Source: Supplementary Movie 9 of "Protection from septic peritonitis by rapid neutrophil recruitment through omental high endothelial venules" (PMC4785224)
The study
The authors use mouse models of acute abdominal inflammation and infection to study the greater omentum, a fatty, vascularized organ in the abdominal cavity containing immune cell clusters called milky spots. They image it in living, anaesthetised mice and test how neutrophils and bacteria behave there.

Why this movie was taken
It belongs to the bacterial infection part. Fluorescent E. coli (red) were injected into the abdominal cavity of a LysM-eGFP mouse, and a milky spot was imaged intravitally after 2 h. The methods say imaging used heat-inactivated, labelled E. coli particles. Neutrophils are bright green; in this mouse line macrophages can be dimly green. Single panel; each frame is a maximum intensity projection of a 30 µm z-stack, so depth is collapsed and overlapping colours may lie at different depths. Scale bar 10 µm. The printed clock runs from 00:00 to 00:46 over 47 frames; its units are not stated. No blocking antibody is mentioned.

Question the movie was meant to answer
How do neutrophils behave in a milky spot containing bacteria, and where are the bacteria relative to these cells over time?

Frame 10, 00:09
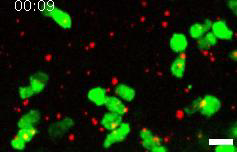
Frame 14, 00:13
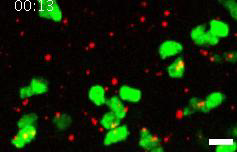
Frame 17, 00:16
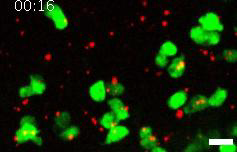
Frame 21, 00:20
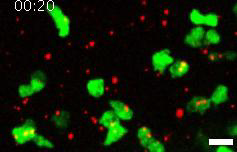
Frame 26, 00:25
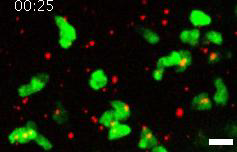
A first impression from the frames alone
Tiny eGFP-positive bodies, far smaller than a cell, appear near the presumed vessel path. Seen: a compact eGFP dot, roughly 1-2 µm wide, is present in frames 10 and 11 and absent from the displayed frames 8 and 12. Between frames 10 and 11 it moves about 3 µm past a stationary bacterium. In frame 39 two similar dots lie about 6-15 µm from a bright cell that has just appeared, on the same curved path used by the brief visitors. The notes do not mention them. Established: activated neutrophils can shed vesicles, tail fragments and cytoplasts in tissue and in vessels. Inference: these may be fragments torn or shed from neutrophils that pause and detach in a capillary. The frame 10-11 dot could instead have come from the crawling carrier, whose front is about 6-7 µm away. A process tip of a deeper cell entering the stack is the main ordinary alternative.

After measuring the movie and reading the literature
Tiny neutrophil-like specks on a probable omental capillary
In two brief events in one movie, bright green specks about one to two micrometres wide appear in mouse omentum on a narrow track used by fast-passing neutrophils; they are probably small pieces of neutrophils in a capillary, but no shedding is seen there.

The tests that would settle this cannot be run: the movie has no vessel label, z-slices or second neutrophil marker, and there is no untreated control. No shedding is seen in either of its two events.

The dots themselves are real. There are four sightings in 3 of 47 frames, forming two events: one dot in frames 10 and 11, and two in frame 39. The same pixels are dark in frames 9, 12, 38 and 40. They measure 1.3-1.9 µm, similar to the labelled bacterial particles, so they may be smaller. Drift is too small to create them. No other convincing free dot was found.

Their position is informative. Bright cells that flash through in single frames outline a narrow curved track. All four dots lie within one pixel of it, although the track, built without frames 10, 11 and 39 and widened by 3 px, covers only 5.2% of the dark field. Two events there by chance would be about 0.3%, in a test chosen after seeing the data. I infer a capillary. Both events also coincide with a cell on the track, but cells are there in 12 of 47 frames, so that alone could be chance (about 0.065).

Neutrophil origin is supported by one other movie of five opened. In Supplementary Movie 7, inside a tracer-filled venule, an adherent neutrophil has a knobbed tail in frames 12-14; in frame 15 a free round dot lies about 5.5 µm from the knob's last position, and it stays nearby for about four minutes. The separation itself falls between frames. Against this reading, those dots measure larger (mostly 2.3-2.9 µm, at coarser sampling), and that movie also holds near-stationary spots with no visible parent, possibly debris. It had TNFα and E-selectin blockade and no bacteria, so bacteria need not be involved there; their role in the main movie is untested.

I put intravascular neutrophil fragments at about 60%. A deep cell tip, slice timing (which could make the frame 39 pair one body) or debris remain possible.

The source paper's passages, Fig. 2, Fig. 3 and Supplementary Fig. 4 do not report such bodies. The phenomenon is known: neutrophil migrasomes about 1 µm wide rise in liver vessels after intraperitoneal E. coli, and neutrophils release vesicles or tether pieces elsewhere. What remains new is the omental site, on few events.

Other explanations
(1) Tip of a deeper cell entering the 30 µm stack, about 12%. For: brief, z collapsed. Against: as sharp as in-focus particles; no cell body follows at the site in the next frame. (2) Slice-timing: one moving object caught at several z-steps, about 12% for frame 39 and less for frames 10-11; it could merge the frame 39 pair into one body, leaving 2-3 bodies in all. Against a whole cell: 1.6-1.9 µm with bright peak. (3) Piece from the crawling carrier in tissue (frames 10-11), about 5%. Against: no strand seen in frames 8-10, and the site is on the visitors' track. (4) Other fluorescent debris or platelet-like body, about 10%; not excluded, and the parentless spots in Movie 7 favour it. (5) Detector or codec noise, below 1%.

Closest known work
Nearest: PMC11251984 (opened in passages): Ly6G+ neutrophil migrasomes about 1 µm wide in mouse blood and liver vessels, increased after i.p. E. coli or LPS. Same: size, intravascular, peritoneal infection. Differs: liver, markers and counts. Left as new: only the site (omentum) and a possible tail-tip release under E-selectin block. PMC8230032 (opened in passages): review of ENDS, tether pieces left by rolling neutrophils, rounding in about 4 h (citing Marki 2021, original not opened; its listed authors include a K. Buscher); ours are already round. PMC10897202 (opened in passages): real-time release of large neutrophil vesicles in liver sinusoids. PMC11031483 (opened in passages): putative neutrophil microparticles in cremaster vessels after LPS. PMC11196655 (opened in passages): omental neutrophil diapedesis, no fragment passage returned. PMC10431918 (opened in passages): uropod detachment, no fragment passage returned.

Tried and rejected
Noise and codec ghosts: rejected (peaks 167-234 against about 60-78). Drift: rejected. Red bacterium inside the dot: no support. Co-occurrence of dots and cells as evidence: 2 of 2 events, but chance about 0.065, so treated as weak. Automated dot counts in s3, s4, s7, s8: discarded, since they mix clock characters, rolling cells and debris. With/without-bacteria comparison: impossible with these movies. The stated distance from the crawling carrier was not measured.

